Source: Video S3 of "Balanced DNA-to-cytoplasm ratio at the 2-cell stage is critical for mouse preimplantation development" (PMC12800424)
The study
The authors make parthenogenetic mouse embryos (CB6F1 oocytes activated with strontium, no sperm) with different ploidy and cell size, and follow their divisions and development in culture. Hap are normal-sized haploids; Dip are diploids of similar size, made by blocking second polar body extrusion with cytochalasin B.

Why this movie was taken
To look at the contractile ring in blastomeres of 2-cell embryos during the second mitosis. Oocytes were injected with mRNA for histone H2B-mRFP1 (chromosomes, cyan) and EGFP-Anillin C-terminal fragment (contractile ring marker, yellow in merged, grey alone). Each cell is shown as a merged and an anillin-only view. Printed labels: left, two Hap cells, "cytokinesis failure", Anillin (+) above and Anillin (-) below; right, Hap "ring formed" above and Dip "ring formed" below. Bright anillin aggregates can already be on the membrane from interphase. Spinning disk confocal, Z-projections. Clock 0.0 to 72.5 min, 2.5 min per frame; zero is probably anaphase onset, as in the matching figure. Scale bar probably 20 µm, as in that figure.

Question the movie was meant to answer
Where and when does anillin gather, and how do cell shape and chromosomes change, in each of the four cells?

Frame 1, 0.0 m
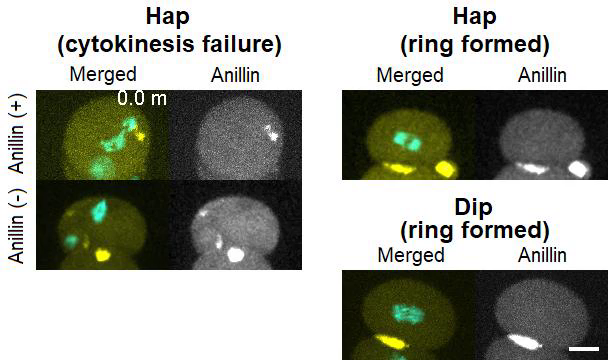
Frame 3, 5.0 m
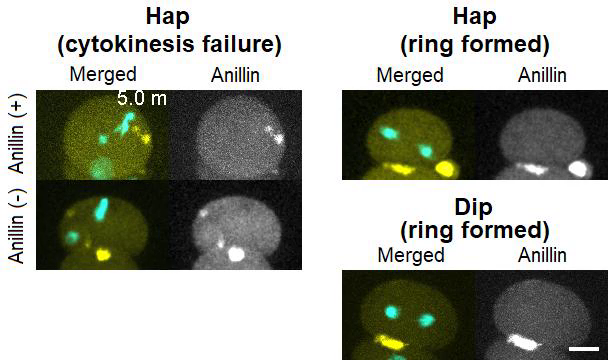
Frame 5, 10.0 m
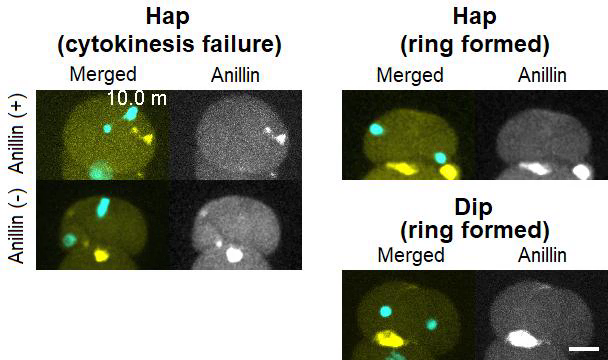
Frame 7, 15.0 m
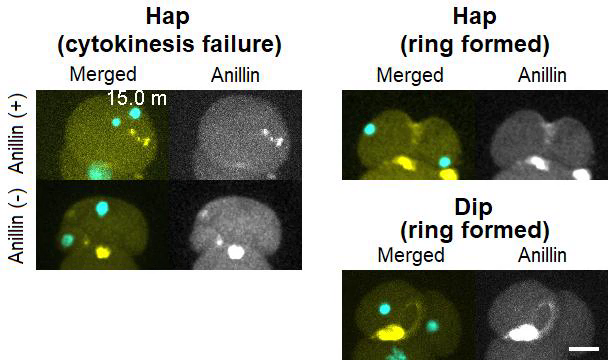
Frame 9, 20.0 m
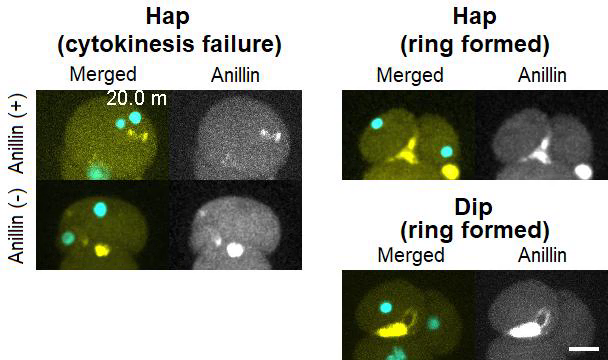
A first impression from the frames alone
The rod shape argues against hidden separation along the viewing axis. The H2B mass is a narrow rod, roughly perpendicular to the cortex, from 0 to about 10 min, then collapses into one round mass by about 15 min. A metaphase plate looks like a rod only edge-on, so its spindle axis should lie in the image plane and anaphase should be visible sideways. Sets moving apart in depth should instead look like overlapping face-on discs. This weakens the main caveat in the notes. It favours mitotic exit without anaphase, or a brief stretch along the rod axis that recoils. With only about 20 chromosomes the plate may not be a simple disc, so this is an argument and not proof.

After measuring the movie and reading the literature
Undivided chromosomes drawn to one side, nucleus re-forms
In one haploid mouse cell that fails to divide, the chromosomes narrow into a short rod, shift as one body towards the cell surface and round up into what looks like a single nucleus; the rod shape alone does not prove they never separated, and the picture fits the one-poled division failure the authors already describe.

What cannot be tested comes first: this cell has no spindle marker, and only a projection exists, so neither the spindle axis nor depth can be measured. Everything below rests on one cell.

The question is whether, in this haploid two-cell blastomere that fails its second mitosis without gathering anillin, chromosomes part unseen along the viewing axis. The first reader argued no, because a rod must be a plate seen edge-on.

The rod is real. A broad angular mass (20.4 x 11.5 px at 0 min) narrows to 23.5 x 9.1 px at 5 min and is nearly round by 15 min. It also moves: about 3.7 µm in 10 min, 17 degrees off its long axis, with the tip nearly touching the outer cortex. The cell's upper edge stays within 1 px meanwhile.

The argument from shape is weaker than it sounds. In the one normally dividing haploid cell, both separating sets are stretched along the separation axis at 5-7.5 min (2-7 degrees). So a rod can lie along the spindle. This is no rule: the diploid cell shows no consistent angle, the rod is more elongated than any set I measured, and a normal half-sized haploid shows a bar before anaphase. An edge-on plate stays possible, about 20%.

Hidden separation remains unlikely but is not excluded, about 12%. The late nucleus (240-245 px) matches diploid daughters (238-295) rather than haploid ones (134-175), yet undivided cytoplasm could also enlarge it. Against my reading, in another movie two sister nuclei in one blastomere pass for a single round body for hours.

The reading I prefer, about 60%, is a one-sided spindle drawing all chromatin to a cortical pole. In the paper's one monopolar-like cell with tubulin, chromatin lies within 1-12 degrees of the tubulin axis, then compacts at the cortex into one nucleus; it is, however, less rod-like. One mass becoming one nucleus is seen in one blastomere in each of 3 of 4 other movies; the long rod in none, at slower sampling.

The authors show this cell in Figure S3F, describe chromosomes moving toward a single pole and forming one nucleus, and define anaphase in such cells by first displacement, so clock zero does not prove chromatid parting. Plk4-depleted mouse blastomeres also move monopolar spindles to the cortex and fail cytokinesis. What is left is small: whether anillin-negative failures are the monopolar-like ones, which needs tubulin and anillin in the same cells.

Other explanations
(1) First reader: metaphase plate edge-on, spindle axis across the rod, exit without anaphase. About 20%. For: very narrow rod (2.5:1), no sideways split; a condensed bar also appears by eye in a normal Halved-Hap cell before anaphase, so bars can be pre-anaphase chromatin; the rod is more elongated than any separating set I measured. Against: in the normal Hap cell (1 of 1) at 5-7.5 min, 2 of 2 sets are elongated along the separation axis (2-7 deg, up to 16.2 x 8.9 px), so a rod need not be an edge-on plate; the Dip cell shows no consistent angle (2-64 deg after frame 1). The mostly axial movement fits poorly. No clean edge-on haploid plate with known spindle axis was available as a control. (2) Separation hidden in depth: about 12%. For: mmc7 lower blastomere shows two sets can overlap and look single. Against: about diploid-sized nucleus; stacks of 11-21 sections at 4-8 µm. (3) Brief stretch along the rod and recoil: about 6%. Length rises only 20.4 -> 23.5 px while width falls; no two-lobed profile. (4) Display artefact: about 2%; narrowing begins before saturation and the authors' own still shows the rod.

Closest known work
Nearest: PMC12800424 (opened), same cell and same outcome; what is left is only the rod geometry and the untested link Anillin (-) = monopolar-like. PMC3898710 (opened, passages): Plk4- or Cep152-depleted mouse blastomeres make monoastral spindles that relocate toward the cortex and fail cytokinesis; differs in cause, mean delay of 384 min, and attempted cytokinesis with fragments. PMC5484709 (opened, passages): human haploid parthenotes self-diploidise by failed cytokinesis or furrow-less 'endomitosis', some with a single nucleus; differs in species, mostly first cycle, no chromosome dynamics of this kind. PMC6811537, PMC10965688 (not opened, abstracts only): background.

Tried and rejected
Integrated H2B to count chromatin sets: rejected, saturated from 7.5 min and gains differ between panels. mmc3 chromatin axis: first script crashed, second crop cut off the mass and caught the zona (first block, discarded), third used. Second H2B body as a missing anaphase set: rejected. Dip sets as a rod control: came out against a general rule (2-64 deg), so the counterexample rests on one Hap cell. mmc7 as two repeats: my first report counted by eye from sparse frames; the strip shows only the upper blastomere qualifies and the lower one is a counterexample. Edge-on plate control in mmc3: no clean one could be measured, only looked at. Anillin (+) nuclei: partly hidden by the printed clock, not used.

